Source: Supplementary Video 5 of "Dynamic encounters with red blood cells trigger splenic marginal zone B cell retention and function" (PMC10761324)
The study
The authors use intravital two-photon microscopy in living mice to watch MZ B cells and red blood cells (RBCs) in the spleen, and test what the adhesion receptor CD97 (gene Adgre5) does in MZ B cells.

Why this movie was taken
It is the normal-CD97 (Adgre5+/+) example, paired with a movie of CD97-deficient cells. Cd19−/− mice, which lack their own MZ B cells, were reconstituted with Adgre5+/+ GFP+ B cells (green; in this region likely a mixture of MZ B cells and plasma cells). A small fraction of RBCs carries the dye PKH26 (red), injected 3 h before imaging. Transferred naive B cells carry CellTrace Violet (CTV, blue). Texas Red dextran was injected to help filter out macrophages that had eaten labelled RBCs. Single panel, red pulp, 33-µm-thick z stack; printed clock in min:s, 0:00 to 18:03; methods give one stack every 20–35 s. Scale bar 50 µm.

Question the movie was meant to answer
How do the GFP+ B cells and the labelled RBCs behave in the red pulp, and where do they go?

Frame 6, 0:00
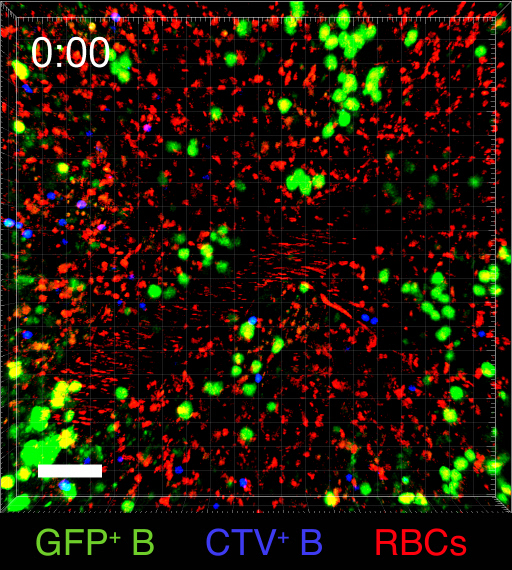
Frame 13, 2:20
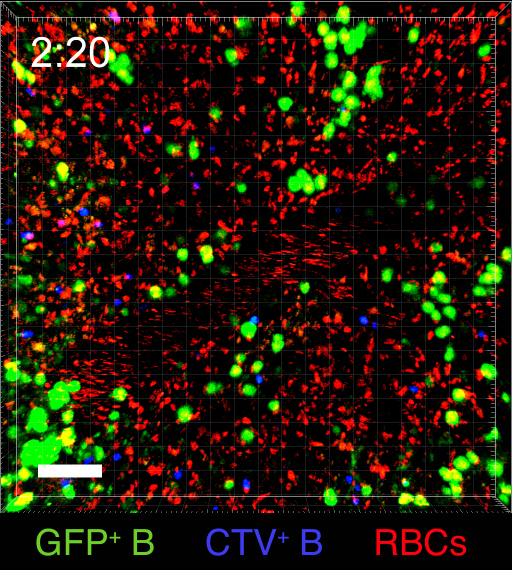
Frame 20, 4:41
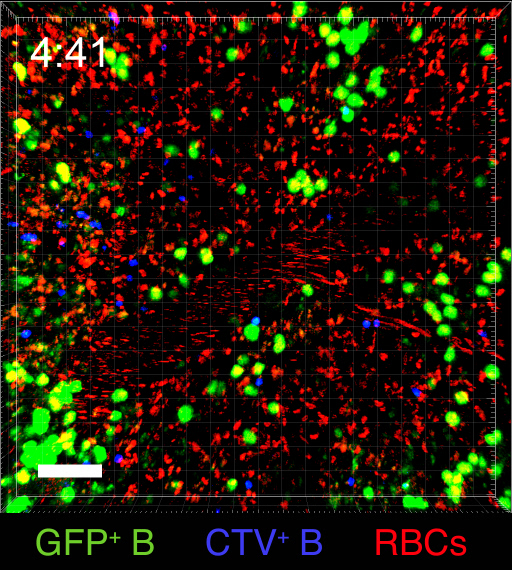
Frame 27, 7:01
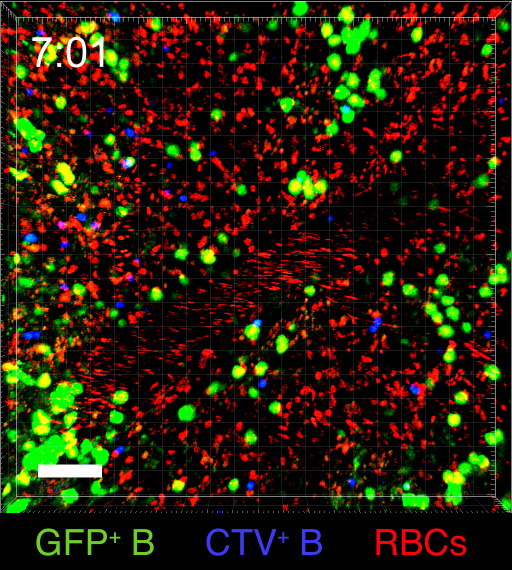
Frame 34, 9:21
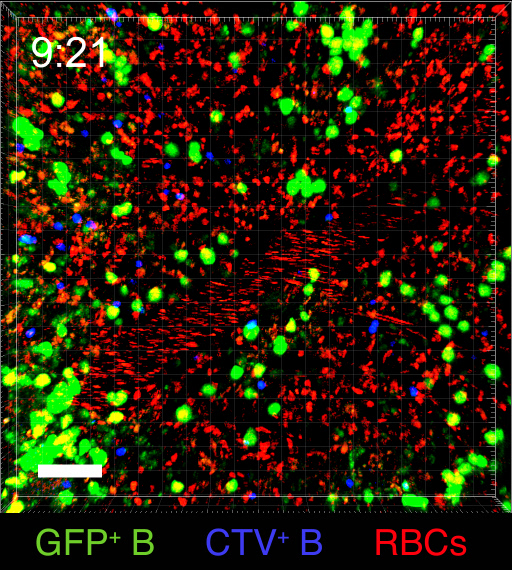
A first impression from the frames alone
One GFP+ streak in the sinus suggests a B cell carried at about RBC speed despite intact CD97. Seen (frame-by-frame notes; frame 23 is not on the contact sheets): a thin GFP+ streak about 20 µm long lies parallel to the RBC dashes, has no PKH26 signal, and is absent in the stacks before and after. Established: in a scanning microscope, the tilt and length of a moving cell's image depend on its speed relative to the scan. Inference: matching the RBC dashes suggests a cell carried freely rather than rolling or crawling, and makes crossover from an RBC unlikely. A 20 s stack interval would miss most such transits, so they could be more common than one event suggests. Its origin and B cell subset are unknown.

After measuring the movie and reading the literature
One green cell probably swept through spleen sinus
In 1 of 55 image stacks, a thin green streak in a large spleen blood channel is probably a labelled B-lineage cell carried by the blood, but its speed does not match the red cells measured around it, and the paper already plots a few normal-CD97 B cells entering large vessels.

The spleen drains blood through large venous channels, and a B cell that lets go in the red pulp can be swept away. The first reader saw one green streak in such a channel and proposed a B cell carried at about RBC speed although CD97 was intact.

The test that counts most against this comes first. In a raster scan, the shift of an object from line to line reflects its speed. The streak shifts about 5 px per line; clean RBC dashes in the same region shift about 1.7. At most 1 of 134 dashes, or 1 of 60 of similar width, reaches the streak. The overall axis does look alike (8.9 against 9.7 degrees), which is what the eye saw, but a speed match is not supported. Raw planes, scan rate and B-cell markers are unavailable, so depth, true speed and subset stay untested.

The streak itself is real: 1 event in 1 of 55 stacks, 27.5 px (about 22 um) long, almost pure green, absent before and after. The same detector finds 296 transient red streaks and no other green one in the sinus. It is tilted over five scan lines, unlike a horizontal glitch, and each line cuts up to 8-9 um, which suits a lymphocyte.

The one other opened movie with a large sinus, the CD97-deficient Video 6, holds 1 similar streak in 100 stacks, beside an author arrowhead. It too shifts more than most RBC dashes around it, for reasons I cannot settle. One against one says nothing about genotype. Videos 2-4 show no such sinus in the frames viewed.

I judge a flowing GFP+ B-lineage cell most likely (about 75%). A fixed thin process seen only once (about 10%) or another flowing cell type (about 11%) remain open. Recent release is unsupported, since no nearby GFP+ cell vanished; a cell already circulating is simpler, at roughly one per 10^5 RBCs with a very wide error.

"Despite intact CD97" adds little. Figure 2j already plots GFP+ B cells entering large vessels in 2 of 6 Adgre5+/+ points by eye, and cites this movie. Figure 2h finds MZ-phenotype B cells in blood of control mice. Lymphocytes caught in splenic flow (PMC7237890) and scan distortion of moving blood cells (PMC6610068) are known. What is left is one unmarked, ordinary example.

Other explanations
1) Stationary thin GFP+ process or wall cell, about 10%: a fixed 2-um fibre at this angle has the same shape, and the RBC mismatch favours it. Against: it would exist in only 1 of 55 stacks, with no attached body in frames 22 or 24.
2) Scanner, detector or codec line, about 3%: should be horizontal; this one is tilted over 5 rows, confined to 22 um and single-channel.
3) RBC bleed-through, below 1%: R about 14 against G about 135.
4) Flowing GFP+ or autofluorescent object that is not a B cell, about 11%: a platelet or small fragment is disfavoured by chords up to 8-9 um, but no marker is available.
5) Within the lead reading, local release versus an already circulating cell. Circulation is simpler: 1 green streak against 2588 elongated red objects (includes some tissue RBCs, merges dashes) at 2.24% labelling is about 1 per 10^5 RBCs, plausible for circulating GFP+ B cells; with a count of 1 the 95% range is about 0.03-5.6 events.

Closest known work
Nearest: PMC10761324 (opened; the source). Same: Fig. 2j counts GFP+ B cells entering large vessels, normal-CD97 cells included. Left as new: one unmarked mid-flow streak in Video 5, with no rate, subset or origin.
PMC7237890 (opened in passages): in intravital spleen, T cells in MZ/red pulp "caught in regions of blood flow", said there to match follicular B cells in Arnon 2013 (not opened); GFP+ RBCs seen as "flying" cells. Differs: other cells, no scan-sheared B cell in a sinus.
PMC6610068 (opened in passages): scan speed and direction alter a moving RBC's apparent size and slope. Same principle; differs: line scans in brain vessels.
PMC5741619 (opened in passages): 86-94% of MZ B cells stay attached after 30 min of flow, and LFA-1 blockade displaces them to the red pulp. Differs: flow chamber and fixed tissue.

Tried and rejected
Speed match to RBCs: tested with common thresholds and size-matched dashes; failed. My earlier suggestion that the mismatch is a crowding bias is withdrawn as an explanation.
A first transient-green detector without shape and overlap limits was swamped by cell-edge flicker. An oriented-line filter ranked frame 23 only second of 55 because cell edges also score, so it does not support the finding. Row autocorrelation gave shifts of 5, 10, 14 px at lags 1-3 for the streak but 1 px at lag 1 for most RBC regions, also against a match, and noisy beyond.
Blue (CTV+) flow control: 0 transient blue streaks in Video 5, so no positive control from naive B cells; the single Video 6 candidate was not followed up. A second Video 6 green candidate (frame 19) lay in crowded tissue and was rejected. A search for a GFP+ cell lost from the sinus edge between frames 22 and 23 found none.

